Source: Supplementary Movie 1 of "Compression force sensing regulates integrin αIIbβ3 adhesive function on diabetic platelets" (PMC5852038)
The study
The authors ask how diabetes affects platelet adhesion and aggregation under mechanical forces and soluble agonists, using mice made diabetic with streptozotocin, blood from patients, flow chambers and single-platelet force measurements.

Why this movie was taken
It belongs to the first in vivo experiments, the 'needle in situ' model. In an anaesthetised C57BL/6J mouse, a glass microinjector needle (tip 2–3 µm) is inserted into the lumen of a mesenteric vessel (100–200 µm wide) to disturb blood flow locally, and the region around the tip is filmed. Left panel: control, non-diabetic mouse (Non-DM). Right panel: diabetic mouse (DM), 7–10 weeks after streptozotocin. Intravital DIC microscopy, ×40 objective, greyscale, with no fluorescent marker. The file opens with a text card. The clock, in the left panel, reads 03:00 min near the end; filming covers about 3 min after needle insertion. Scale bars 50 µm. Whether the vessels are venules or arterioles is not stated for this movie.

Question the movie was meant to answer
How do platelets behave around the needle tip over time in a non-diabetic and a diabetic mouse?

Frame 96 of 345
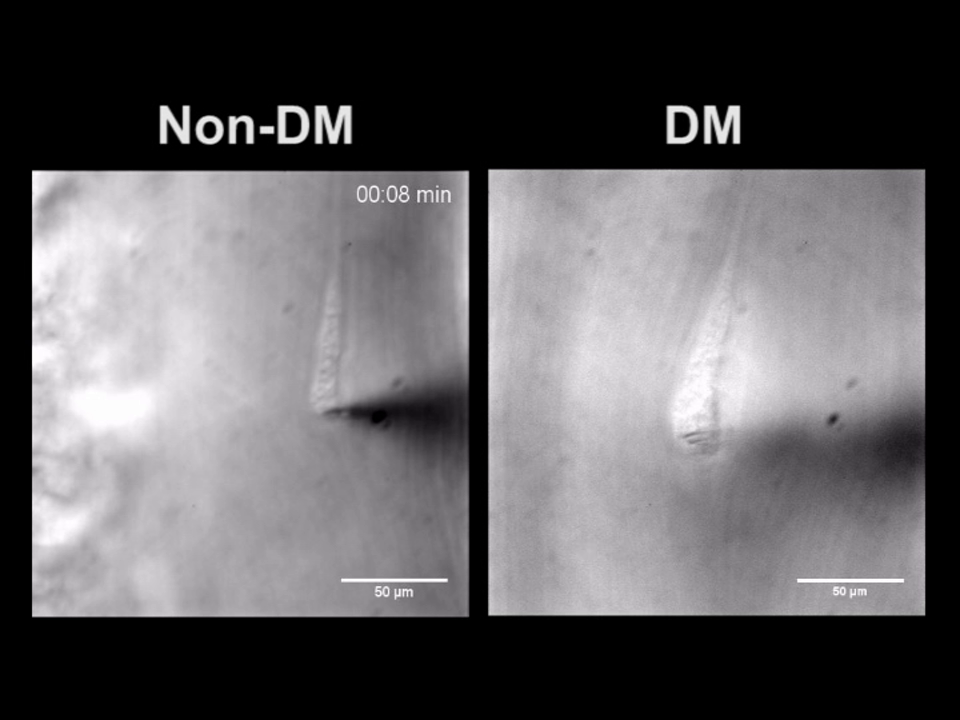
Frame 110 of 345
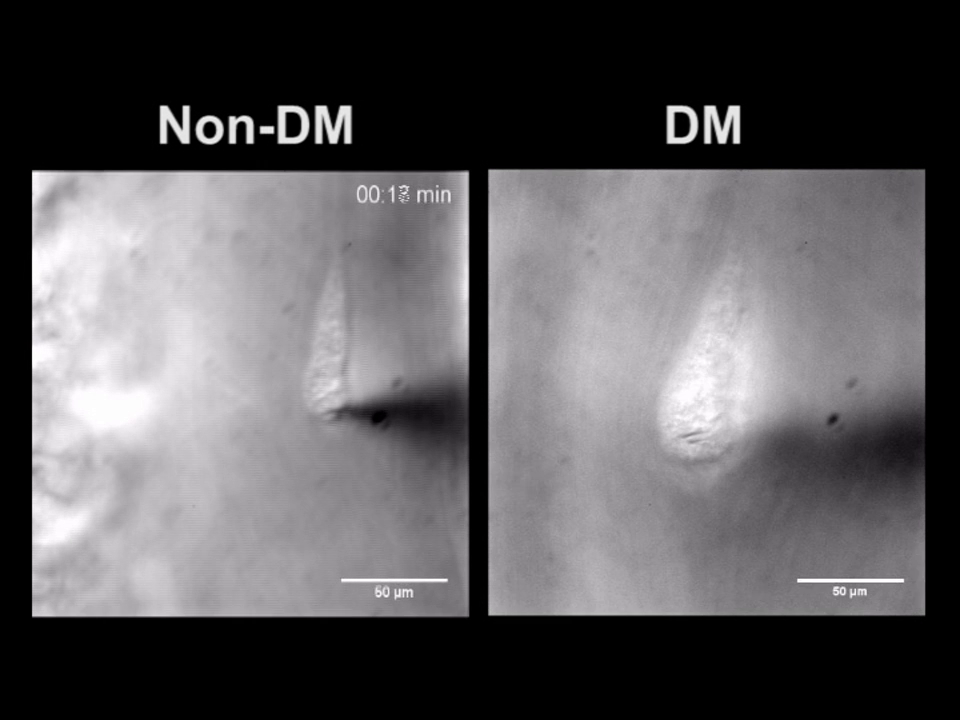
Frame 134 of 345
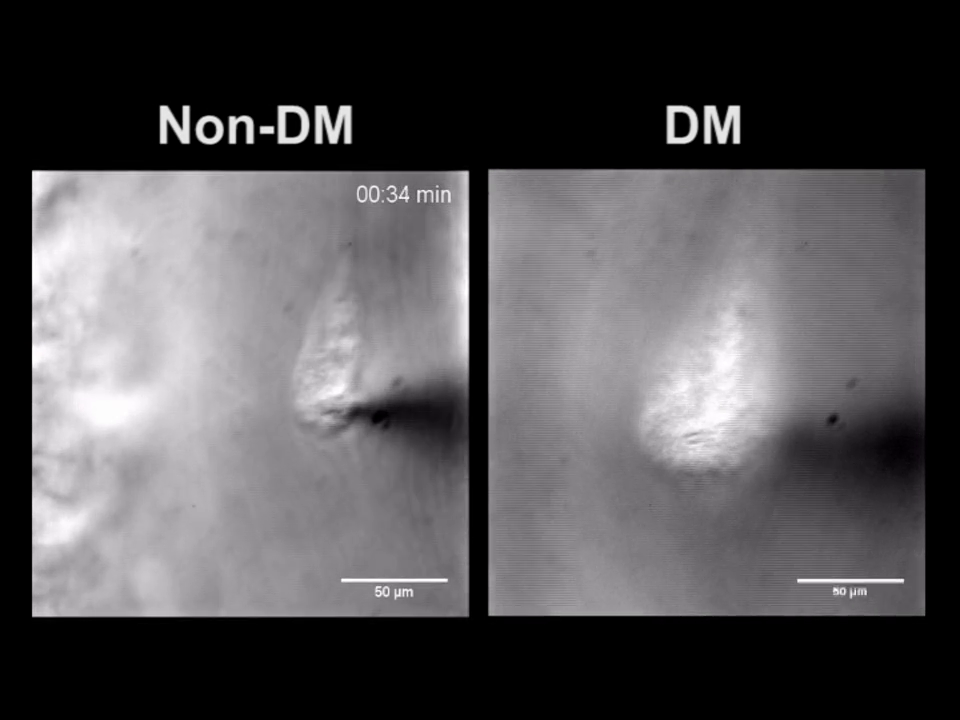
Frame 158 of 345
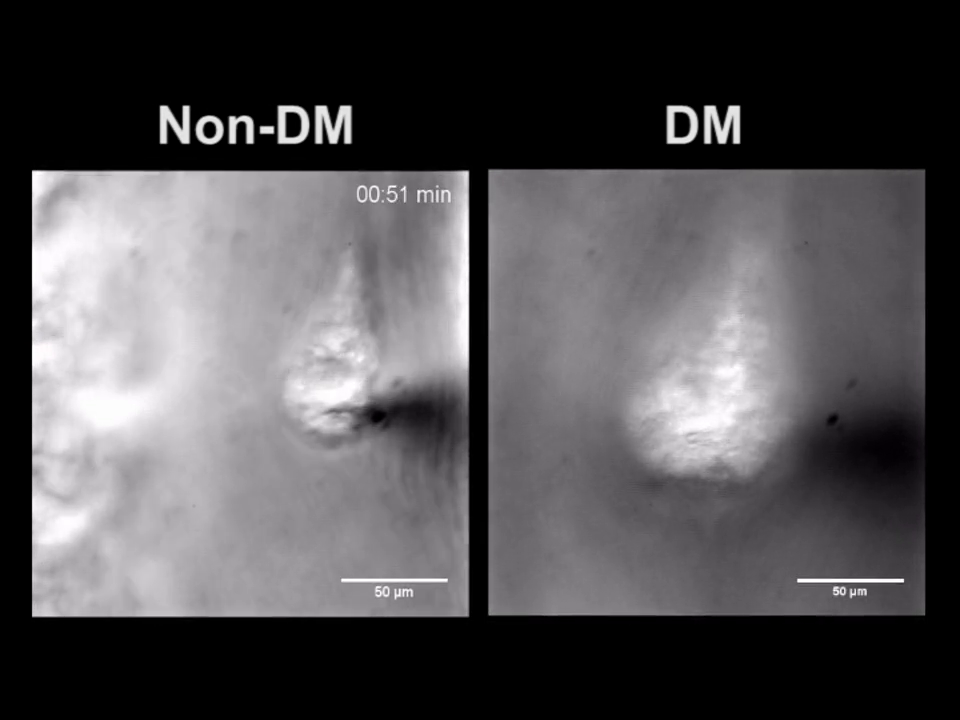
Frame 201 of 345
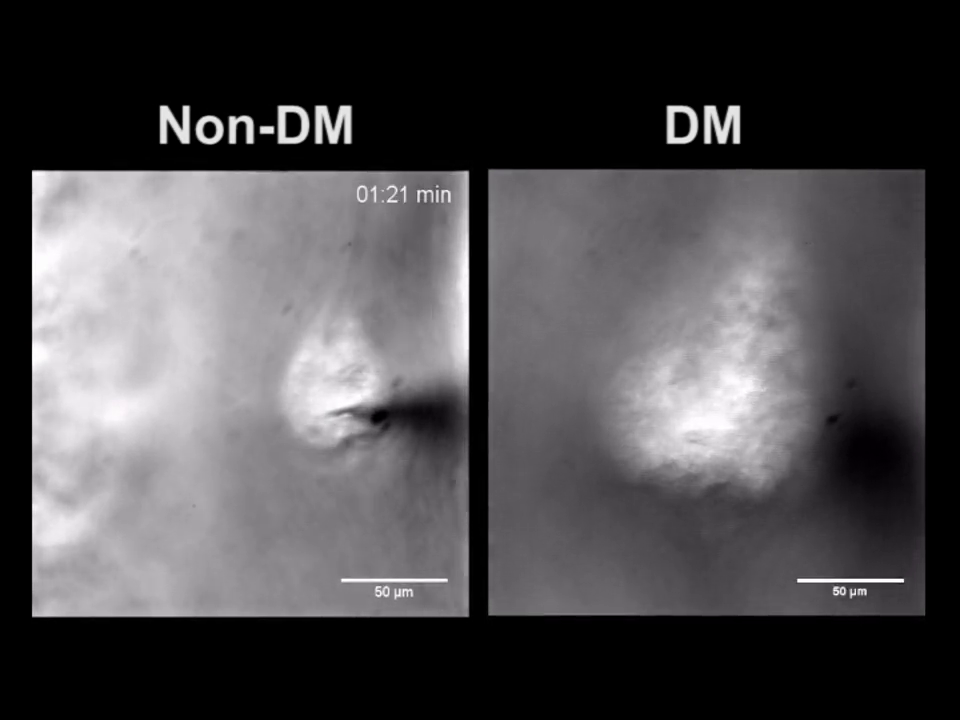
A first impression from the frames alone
Both aggregates pull their contents toward the needle against the presumed flow, fastest at the far end. Seen (measured in the notes): granules in the downstream half move toward the tip at about 0.5 µm/s, slowing to 0.1–0.3 µm/s beside the glass, while the outline does not shorten. Known: platelets can contract and shorten tethers, and drag pushes captured cells downstream. Inference: a velocity that rises with distance from the anchor is what distributed shortening along the mass would give, with new platelets renewing the far end like a treadmill. It begins within the first 20 s, probably before much fibrin. The background describes only accumulation. Recirculation in the wake could also push loose platelets toward the needle and must be excluded.

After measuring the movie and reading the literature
Young platelet clumps draw inward against blood flow
In 6 of 6 filmed clumps, platelets trailing downstream of a needle tip in a mouse vessel were drawn back toward the tip, against the inferred blood flow, during roughly the first 40–60 seconds; whether platelets contract to do this was not tested.

What is missing comes first: these movies contain no myosin inhibition, labelled platelets, flow tracers or volume measure. The motion can be seen; its cause cannot.

A platelet clump behind a needle tip should be dragged downstream. Its interior does the opposite. Kymographs show ordered texture lines converging on a still needle in both mice. Speeds reach 0.5–0.6 µm/s at 40–47 µm in the control and 0.85–0.93 µm/s at about 60 µm in the diabetic mouse, falling to zero at the glass. A synthetic compression was recovered; four background grids moved at −0.04 to 0.09 µm/s and none shortened. Beyond 45–60 µm the tracking is noisy, so the reader's 'fastest at the far end' is shown only within that distance. The outline hardly shortens until about frame 120–128.

Movie 2 repeats it: inward motion in 4 of 4 panels, 6 of 6 aggregates overall. Axial shortening excludes zero in 4 of 6; vehicle and TGX221 do not reach it. The motion fades over about 40–60 s.

Flow direction is inferred from the paper's arrows and streaming tails. A recirculating wake of loose cells would not keep its texture ordered for tens of frames.

Is it contraction? A cohesive, anchored mass under platelet tension is the best account, about 62%. But 3 of 6 aggregates widen while they shorten, and in the control and TGX221 the widening is at least as large, so area loss is not shown. Passive rounding and flank growth remain a serious rival. Tilt is unlikely: far texture stays equally sharp in the control and falls slightly in the diabetic mouse.

Later, 3 of 6 aggregates (aspirin/clopidogrel, TGX221, PI3Kβ−/−) stretch away from the needle. The control does not stretch significantly on the whole grid, although a small zone had suggested reversal. Each panel is one aggregate, so no diabetes or drug effect can be claimed.

The source paper reports area, instability and shell loss only; Fig. 1, Fig. 7 and Supplementary Fig. 1 show no internal motion (text). The kind is known: PMC7596481 measured 4–8 µm/min shrinkage, mostly downstream, and cites Ono 2008 for contraction under flow without thrombin or fibrin. What remains new is the setting: in vivo, the first minute, several-fold faster, in aggregates the authors describe as discoid and P-selectin-negative. The deciding test is sparse platelet labels with flow tracers and a volume measure, with and without myosin inhibition.

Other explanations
1. Passive rounding or stress relaxation of a cohesive mass plus growth at the flanks, about 30%. For: widening in 3 of 6. Against: aspirin/clopidogrel and PI3Kβ−/− shorten without significant widening; passive relaxation must still beat drag. Not excluded.
2. Recirculating wake carrying loose platelets, about 2%. Against: texture lines stay ordered for 20–40 frames; median match correlation mostly 0.7–0.98 over 4 frames; speed zero at the anchor. No tracers, so not tested directly.
3. Flow running from taper to needle, about 2%. Against: Fig. 1b,d arrows, tails. Red cells are not resolved.
4. Tilt or focus change, about 4%. For: tilt gives speed linear with distance; DM far-zone sharpness falls from 1.1–1.2 to 0.95–1.0. Against: non-DM far sharpness stays 1.0–1.2; tilt does not predict widening.
5. Drift or splicing: rejected; needle still within −0.02 to 0.03 µm/s in Movie 1, no splices. In Movie 2 references reach 0.13 µm/s in one knockout window.

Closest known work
Nearest opened: PMC7596481 (passages). In vitro occlusive thrombi shrink at 4–8 µm/min, more downstream, with slight upstream movement. It cites Ono 2008 for contraction under flow at 1,800/s, independent of thrombin and fibrin, fastest downstream, and Muthard & Diamond for about 6 (downstream) and 3 (upstream) µm/min. Same: polarity and, for Ono, flow. Left as new: in vivo at a needle tip, within the first minute, during growth, in aggregates the authors call discoid and P-selectin-negative; local speeds of about 25–55 µm/min in Movie 1. Ono 2008 was not opened and may hold more.
PMC9192180 (opened): thrombin-free aggregates contract after flow stops; thromboxane block attenuates local contraction. Differs: stopped flow, collagen.
PMC10877441 (opened): low-dose blebbistatin abolishes thrombus contraction but not build-up, as cited there. No motion map in passages read.
PMC8745592 (opened): ADP, thromboxane or Syk block loosens aggregates on collagen, scored by eye.
PMC10275038 (opened): viscoelastic bonds against drag; no active contraction in passages read.

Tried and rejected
Splices, duplicates, drift and focus as main causes. Automatic apex detection failed; read by eye instead. Speed rising to the very tip: not reproducible. Bulk densification: not shown. A diabetes-specific late stretch: not supported. In a small non-DM zone the median was −0.18 to −0.38 µm/s with wide spread, but on the whole grid it was 0.01 [−0.07, 0.04] at frames 180–240 and −0.09 [−0.17, −0.02] at 240–330, without axial stretch. Left scale bars of Movie 2 were not detected; the right-hand bar (76–77 px) was used. Ten searches gave no report of this motion in needle-tip aggregates; an eleventh was refused.

